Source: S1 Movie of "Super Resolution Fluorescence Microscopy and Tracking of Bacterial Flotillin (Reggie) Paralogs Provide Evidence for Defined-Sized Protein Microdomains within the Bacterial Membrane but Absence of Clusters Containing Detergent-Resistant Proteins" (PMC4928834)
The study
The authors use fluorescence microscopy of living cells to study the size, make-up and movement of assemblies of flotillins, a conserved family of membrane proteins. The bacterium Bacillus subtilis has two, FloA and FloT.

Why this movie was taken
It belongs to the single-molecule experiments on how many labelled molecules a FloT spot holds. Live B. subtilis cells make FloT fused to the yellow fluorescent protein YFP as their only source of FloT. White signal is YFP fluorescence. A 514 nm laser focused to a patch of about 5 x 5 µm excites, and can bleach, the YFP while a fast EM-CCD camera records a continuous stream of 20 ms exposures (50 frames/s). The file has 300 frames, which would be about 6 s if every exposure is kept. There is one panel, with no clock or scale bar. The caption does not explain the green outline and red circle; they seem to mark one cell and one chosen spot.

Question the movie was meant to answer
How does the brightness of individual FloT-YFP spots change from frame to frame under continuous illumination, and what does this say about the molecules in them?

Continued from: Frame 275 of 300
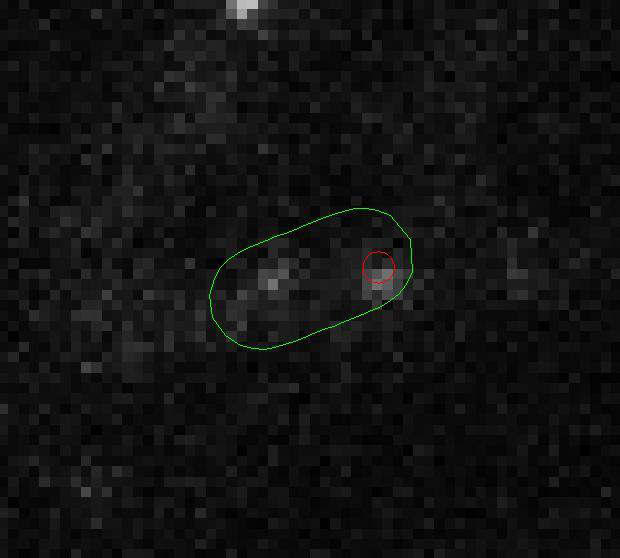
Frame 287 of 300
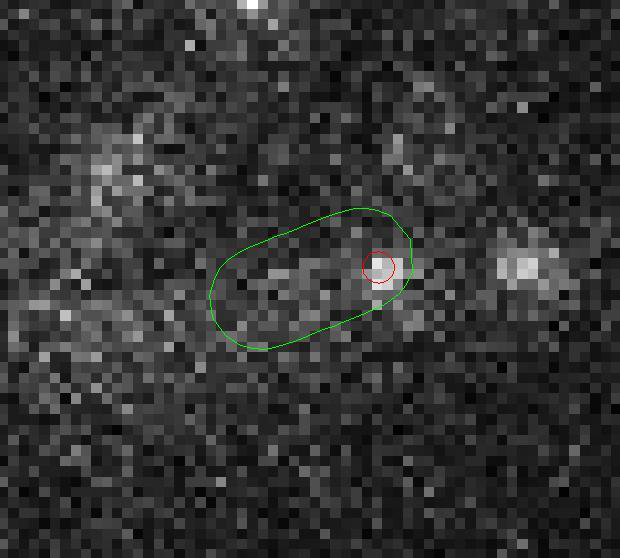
FloT's mid-cell assembly goes dark again while the circled one keeps working YFP lit. The mid-cell focus is gone by frame 277 and no compact spot is seen there in any exposure up to 287, only a diffuse glow, even though noise and weak signal are now stretched into view. The circled assembly, faint on the display at 277, remains detectable and is clear at 285 and 287, so display scaling cannot explain the mid-cell loss. Bleaching is becoming likelier: this dark spell is already longer than the one after frame 174 and deeper, with hardly any light left above the cell's haze, but a long YFP dark state is still possible.

The assembly past the circled pole has relit at least one YFP or come into better focus: much weaker than the circled one at 275, it rivals it by 286 and 287. The field-edge assembly loses much of its light by 285, and this sets off the general brightening, so the glow across neighbouring cells is not FloT accumulating. A grainy patch in one of them at 287 could be a dim assembly lighting, but it appears in only one exposure.

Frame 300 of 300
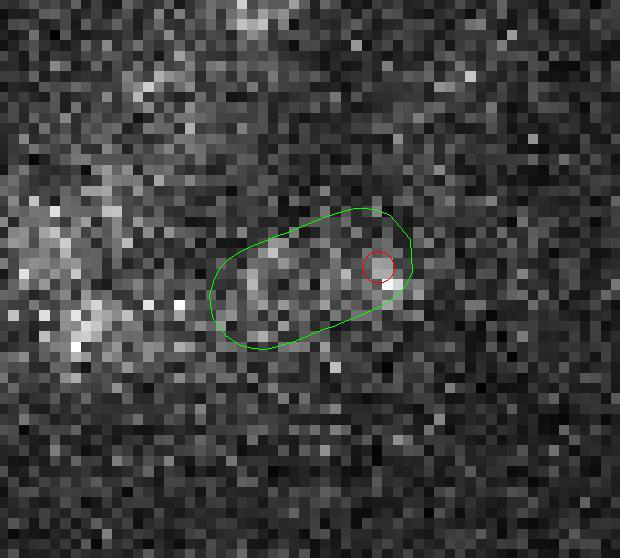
FloT's mid-cell assembly stays dark to the end: no compact focus is seen there in any exposure from frame 277 to 300, only grainy signal in that half of the cell. At about half a second this is its longest dark spell, more than three times the one after frame 174, and the site is darker than in the earlier ones. Bleaching of its last working YFPs is therefore the likeliest reading, but the recording stops before a later return can be excluded.

The circled assembly still holds working YFP, clear at 296 and 298 and ragged by 300. Its dimness at 293 is partly rescaling, because the field-edge assembly brightens up to 294 and 295 before losing most of its light at 296. The assembly past the circled pole fades after 287, returns weakly at 294 and is gone from 297 while the circled one shows, so that loss is real, by blinking, bleaching or focus.

Patches in the neighbouring cell at 300 could be FloT assemblies relighting, but one noisy exposure cannot show it. Overall, the blinking means that counting FloT needs many traces and an independent single-YFP brightness.

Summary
FloT gathers at discrete membrane sites, and these *B. subtilis* cells show a few YFP foci each instead of an even coat. The outlined cell has a mid-cell, a circled and a weak far-pole assembly. Times assume every 20 ms exposure was kept.

Light from the assemblies falls strongly and does not come back. Measured against background noise, mid-cell drops to about a third by frame 12 (0.2 s), when the circled spot overtakes it; the circled spot holds until about frame 35 (0.7 s) and nearly halves in one exposure at 55 (1.1 s). In the second half mid-cell averages about one seventeenth, and the circled spot about one seventh, of its starting brightness, as bleaching would give. On top of this decline the dim assemblies flicker: mid-cell recovers at 58 and 95, drops at 174 (3.5 s) and returns by 190 (3.8 s). Frame 151, with nearly all foci bright for one exposure, is most likely a misplaced first exposure, because frame 152 continues from 150. Mid-cell is dark in every exposure from 277 to 300 (5.5 to 6.0 s), while the circled site still shows light. Foci relight close to their old places, so brightness reports active YFP more than FloT coming and going.

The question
Partly answered. Spots lose most of their brightness early, at different rates, then switch between lit and nearly dark within one or a few exposures. Frames 1 to 12 show the early loss, 134 to 135 and 173 to 174 abrupt drops, 94 to 95 and 197 to 198 returns, and 252 to 254 a brief dark spell. Between frames 60 and 276 the flicker of the three sites in the cell shows no clear correlation, as expected for independent blinking and not for laser or focus changes. Single YFPs in other work stay lit about 0.5 s, then blink on scales of tens of milliseconds (PMC4571581). So each dim spot probably holds only a few lit YFPs, and a dark spot still contains FloT. If the late lit level is one YFP, the brightest assembly began with some ten to twenty lit molecules, but this is a guess: the display rescales, drops reverse and several YFPs may be lit at once. Raw intensities and a single-YFP standard are needed.

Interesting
First, mid-cell and circled FloT stay within about a pixel of their starting sites on average, roughly a twentieth of the cell length, over 6 s. The assemblies may be confined by the membrane or wall on this timescale, although FloT foci rearrange in time-lapse at one image per second (PMC4409396). Fairly sure for mid-cell; photon noise limits smaller shifts. Test: localise foci against fixed beads at lower laser power, with and without wall-synthesis inhibitors.

Second, starting brightness differs several-fold between foci at frame 1, and the circled assembly bleaches much more slowly than mid-cell. Assemblies may hold different numbers of FloT, or foci may contain several unresolved assemblies. Moderately unsure, because focus and beam position affect both brightness and bleaching. Test: even illumination, z-stacks and super-resolution imaging, with calibrated counting.

Third, diffuse signal lies between foci and across neighbouring cells when contrast is stretched (frames 155, 195, 300), and some patches appear at new places. The study's slower FloT-YFP time-lapse also shows foci on a haze that fills the cells. It could be unassembled FloT or assemblies out of focus. Low confidence, since autofluorescence could produce it. Test: image untagged cells identically, then track single photoactivatable FloT molecules to look for a fast pool that exchanges with assemblies.

